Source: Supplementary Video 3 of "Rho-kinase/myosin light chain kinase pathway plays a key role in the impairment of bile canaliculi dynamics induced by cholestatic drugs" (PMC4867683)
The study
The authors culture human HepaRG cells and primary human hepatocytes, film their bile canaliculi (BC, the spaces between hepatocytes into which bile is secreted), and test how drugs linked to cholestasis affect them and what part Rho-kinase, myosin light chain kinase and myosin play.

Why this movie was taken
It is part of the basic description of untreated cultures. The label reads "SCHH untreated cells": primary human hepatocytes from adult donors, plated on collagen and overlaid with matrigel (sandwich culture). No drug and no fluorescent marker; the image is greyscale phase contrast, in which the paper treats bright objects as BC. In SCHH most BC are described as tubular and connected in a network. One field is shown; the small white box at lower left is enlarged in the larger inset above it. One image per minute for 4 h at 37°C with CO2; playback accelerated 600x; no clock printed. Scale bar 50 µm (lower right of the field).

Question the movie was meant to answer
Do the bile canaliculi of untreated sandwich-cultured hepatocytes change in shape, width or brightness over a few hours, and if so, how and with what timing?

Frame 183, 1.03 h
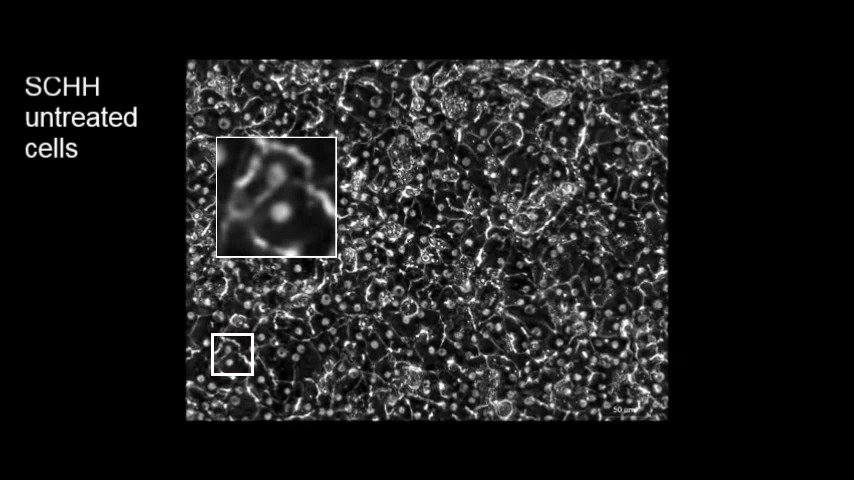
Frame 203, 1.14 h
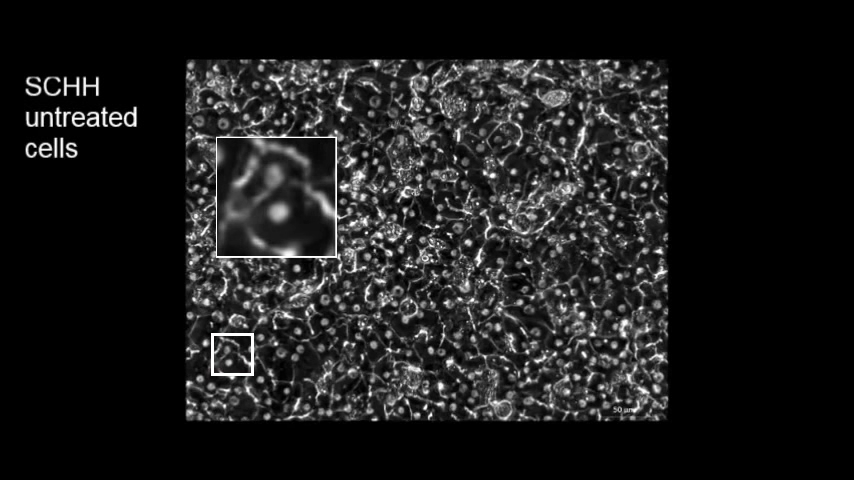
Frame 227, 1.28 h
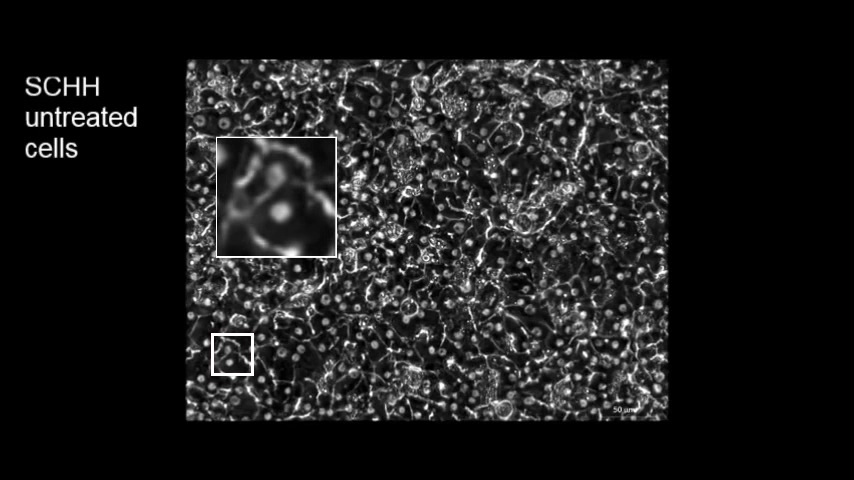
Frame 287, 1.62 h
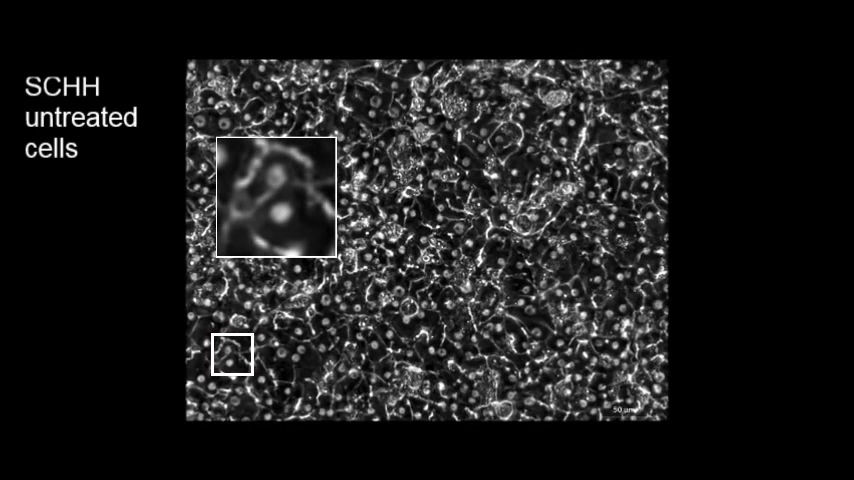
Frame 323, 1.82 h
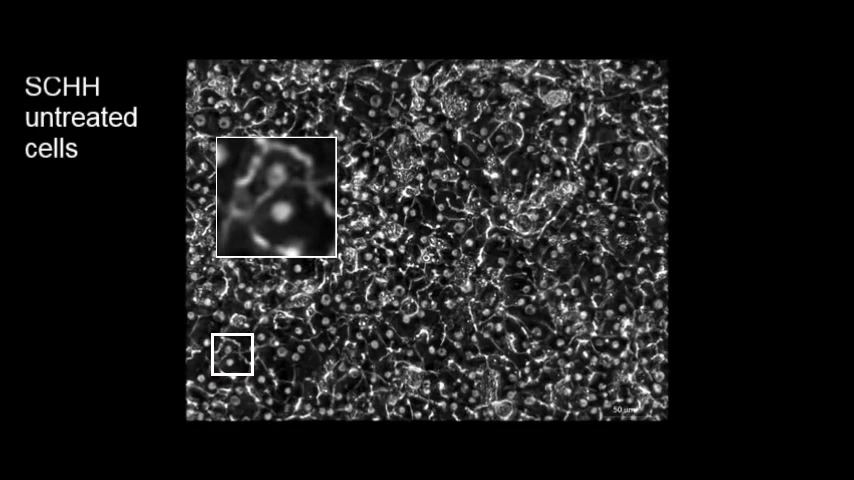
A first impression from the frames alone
The same end of one canaliculus leads both the narrowing and the reopening, as a slow travelling change. Seen in frames and recorded in notes 6-12: the tube narrows from the junction outward (half-loss near 1.2 h at the junction, 1.5 h in the middle, 1.6 h at the far end). It is thinnest near 2.0 h and starts to reopen at the junction just before the far end. Hydrostatic pressure should equalise along an open lumen far faster than this (established physics). A delay of tens of minutes therefore suggests local control, for example an actomyosin or cell-state signal moving along the border, or compartments separated by constrictions (inference). Simple whole-tube squeezing or drainage would not predict that the end that leads contraction also leads relaxation. The order later becomes less clear: the far end fills faster around 3.1 h and the junction around 3.4 h.

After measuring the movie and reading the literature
One bile canaliculus empties progressively from one end
In one tiny bile channel (1 of 1 measured closely) between untreated human liver cells, emptying finished about half an hour later at one end than at the other, and refilling followed a different pattern; other channels in the same film showed no common rule and the cause was not tested.

The claim kept concerns one canaliculus and one cycle. Tests that would establish a mechanism (lumen dye, z-stack, myosin reporter, whole tube in raw images) cannot be run here, and the test for generality came out against.

Hepatocytes squeeze and release the canaliculi between them. The first reader proposed that the junction end of one canaliculus leads both closing and reopening, as a slow travelling change.

I registered the inset, discarded repeated frames (113 distinct images) and followed brightness, area and width. Half-loss moves from about 70 min near the junction to 94-99 min at the inset edge, a 28-30 min lag in 3 of 3 measures. Nucleus, field sharpness and mean brightness are steady.

Several results go against a travelling wave. By area and width, the loss starts within about 10 min along the tube; completion, not onset, is delayed. On reopening, the junction-most stretch is not first, an interior stretch is last, and the lead is 1-14 min depending on measure. At field resolution both ends recover together, at 160 and 162 min.

A uniform squeeze is also insufficient. When stretch 1 stands at 30%, stretches 2-5 hold 49-92% of their brightness while emptying but only 5-30% while refilling; 4 of 4 stretches agree in all three measures. With one shared change and a fixed readout, the first end to empty should refill last.

So parts of this lumen behave differently. The tube empties last near a wide pool that Figure 5A shows outside the inset, and refills as two pieces with a neck. That neck is absent until the trough, so barriers are not shown to cause the ordered emptying. Contractile bulkheads are known in cultured hepatocytes (PMC9930133), but none is visible here. A myosin signal or local tilt remains possible. The reader's pressure argument assumes an open lumen, which is untested.

It does not generalise on this evidence. Of 205 other segments, five were flagged; by eye three are clear tubes, and the same end leads both phases in one of three. Events in the other four movies were unchecked and mostly in short or round lumens.

The paper shows this canaliculus in Figure 5A and plots its area in Figure 5D; Figures 2 and 4 add only static images. It says nothing of order along the tube. What remains new is the measured uneven emptying and refilling of one published example.

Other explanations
1) Slow actomyosin or cell-state signal along the border (first reader): about 20%. For: ordered half-loss; different paths on closing and reopening. Against: near-simultaneous onset in area and width; reopening order not monotone; lead only 1-14 min; no reporter.
2) Local tilt or vertical shift of the border: about 20%. For: one focal plane; tube shifts sideways; faint broad remnant at the trough; lines crossing the junction become visible; this could also give different paths. Against: neighbouring nucleus and arch stay sharp. A z-stack is needed.
3) Whole-tube squeeze or drainage, thinner end vanishing first, no local difference: about 10%. For: simultaneous onset; dimmer end first in 4 of 5 flagged events. Against: with one shared change and a fixed readout the first end to empty should be last to refill; 4 of 4 stretches contradict this.
4) Whole-field focus, lamp or registration artefact: below 2%. About 8% is left for causes not listed.

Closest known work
PMC4867683 (source, opened): same canaliculus and cycle, frames shown, area pooled; left as new is only the measured order and the different refilling path within this one tube. PMC4743477 (opened; highlight of Reif et al. 2015, which was not opened): rhythmic swelling and collapse in mouse sandwich cultures; no order within a tube described in the highlight. PMC9930133 (passages opened): contractile, junction-sealed bulkheads in canaliculi in vitro; laser ablation gives local expansion; no spontaneous sequence in the passages read. PMC10481669 and PMC8272035: abstracts in search results only. Eight searches (19, 20, 23-25, 27, 29) cover seven queries and found no report of such order; open-access titles and abstracts only.

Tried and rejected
General same-end rule: rejected, 1 of 3 clear tubes in SCHH; of the five flagged, one is a crossing of several objects and one a round blob. Visible neck as cause of the ordered emptying: rejected, the neck appears only at the trough. Travelling wave on reopening: rejected, not monotone. Fixed centreline and half-maximum width: replaced, because of inset frame, sideways movement and faint remnant. Focus or brightness artefact: rejected. Fluid moving into side arms: changes of only about 10-15 grey levels, no clear surge. Vertical stub of the arch: 118 to 58 by 72 min, never reopens, not the same cycle. Scale-bar crop missed the bar; no speed in micrometres claimed.

